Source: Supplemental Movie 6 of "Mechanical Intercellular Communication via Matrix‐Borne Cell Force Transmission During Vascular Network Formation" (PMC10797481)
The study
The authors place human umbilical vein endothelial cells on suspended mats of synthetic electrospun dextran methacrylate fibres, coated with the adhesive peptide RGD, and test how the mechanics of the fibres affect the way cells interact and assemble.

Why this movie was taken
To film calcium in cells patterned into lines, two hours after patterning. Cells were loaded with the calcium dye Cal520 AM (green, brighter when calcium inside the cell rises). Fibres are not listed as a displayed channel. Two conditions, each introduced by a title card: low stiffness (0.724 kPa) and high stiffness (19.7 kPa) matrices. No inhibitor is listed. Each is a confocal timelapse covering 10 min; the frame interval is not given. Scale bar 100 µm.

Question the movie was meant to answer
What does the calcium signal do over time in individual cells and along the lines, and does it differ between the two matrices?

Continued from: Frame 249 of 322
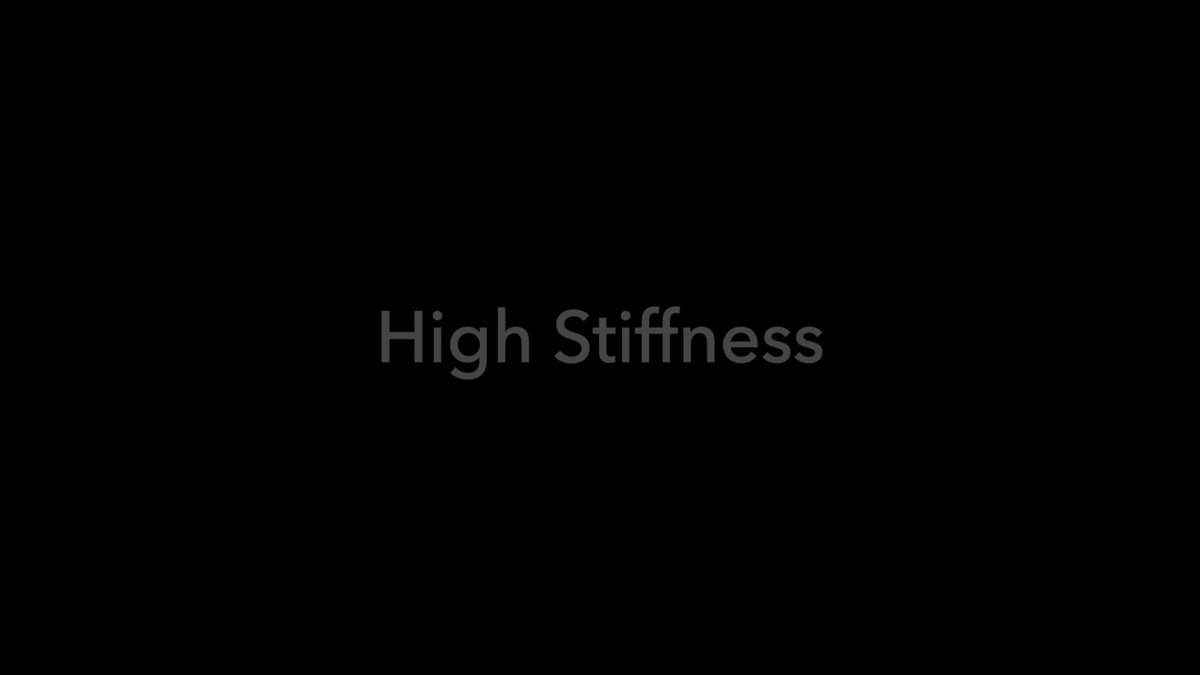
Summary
Human umbilical vein endothelial cells grip RGD-coated fibres through integrins and, two hours after patterning, were spreading in loose lines. Cal520 reports their cytosolic calcium, which probably rises through IP3-receptor store release, perhaps with stretch-activated entry, and falls as SERCA and PMCA remove it.

On soft fibres, six of about 13 cells fired, most more than once. Two midline neighbours peaked together at 25 s; the upper fired again at 175 and 525 s, the lower near 275 and 440 s. A tapered cell peaked near 15, 115 and 260 s, and a compact cell below the pair began raised and fired again at 100 s. The cell abutting the upper midline cell flashed briefly at 15, 165 and 235 s. A compact cell in the lowest cluster rose slightly near 375 s, jumped at 475 s, climbed again to 560 s and was clearing by 590 s.

On stiff fibres, the cells were mostly triangular or branched, with long thin processes, and only two of about 13 fired, once each. A branched cell doubled slowly between about 100 and 300 s, held that level to about 390 s and returned to rest by 490 s. A cell about 160 µm down the line stayed flat until 285 s, rose threefold by 385 s and was nearly back by 500 s. The cells nearest them stayed flat.

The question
Yes, in this pair of lines: soft-fibre cells fired more often and mostly faster, with about 16 rises of at least 1.4-fold in six cells (frames 90–161) against two in two cells on stiff fibres (frames 251–322). Frames 93 and 153 show soft-fibre firing; frame 297 (380 s) shows both stiff-fibre cells high among flat ones. Neither line carried an ordered wave. On soft fibres, only the upper midline cell and the cell abutting it repeatedly rose within 10 s of each other, and not every time. The stiff pair fell together from about 390 s but began nearly 200 s apart, so coincidence is likely.

The difference fits the idea that fibres which yield to pulling promote firing. Softer fibres of this kind are gathered more by endothelial cells (PMC6327038), and traction can open Piezo1 in other cells (PMC6685976). But this is one line per matrix, and spreading, spacing and dye loading also differ. Stiffness need not act the same way everywhere: myofibroblasts oscillate faster when mechanical stress is higher (PMC3653915).

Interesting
1. The abutting soft-fibre pair rose together near 15–25 and 165–175 s, yet the upper midline cell fired without its partner at 525 s, and cells touching the lowest firing cell stayed dim. Coupling may be partial and specific to a contact. Confidence is moderate in the timing and low in the cause, since the pair was picked out from many. Connexin 43 block, apyrase and caged IP3 in one cell would separate gap junctions, ATP and tension.

2. The lower midline cell on soft fibres had pointed processes at its 25 s peak but a rounder, lumpy outline, about a fifth smaller, by 265 s, and did not re-extend. Calcium–calmodulin may have activated myosin light chain kinase and pulled it in. Confidence is low, because clipped Cal520 limits shape comparison and a cell in the paper's FAK-inhibitor movie rounded up with no clear transient. A membrane marker, fibre tracking and MLCK inhibition would test it.

3. In the paper's other movie of soft-fibre lines, clear transients were nearly absent with FAK inhibited (1 of about 11 cells, a slow drift), but persisted with TRPV4 inhibitor (4 of about 12) and GsMTx4 against Piezo1 (7 of about 13). Adhesion signalling may be needed more than either channel alone. Confidence is low with one line each. Replicate lines, combined channel block and calcium-free medium would test this.

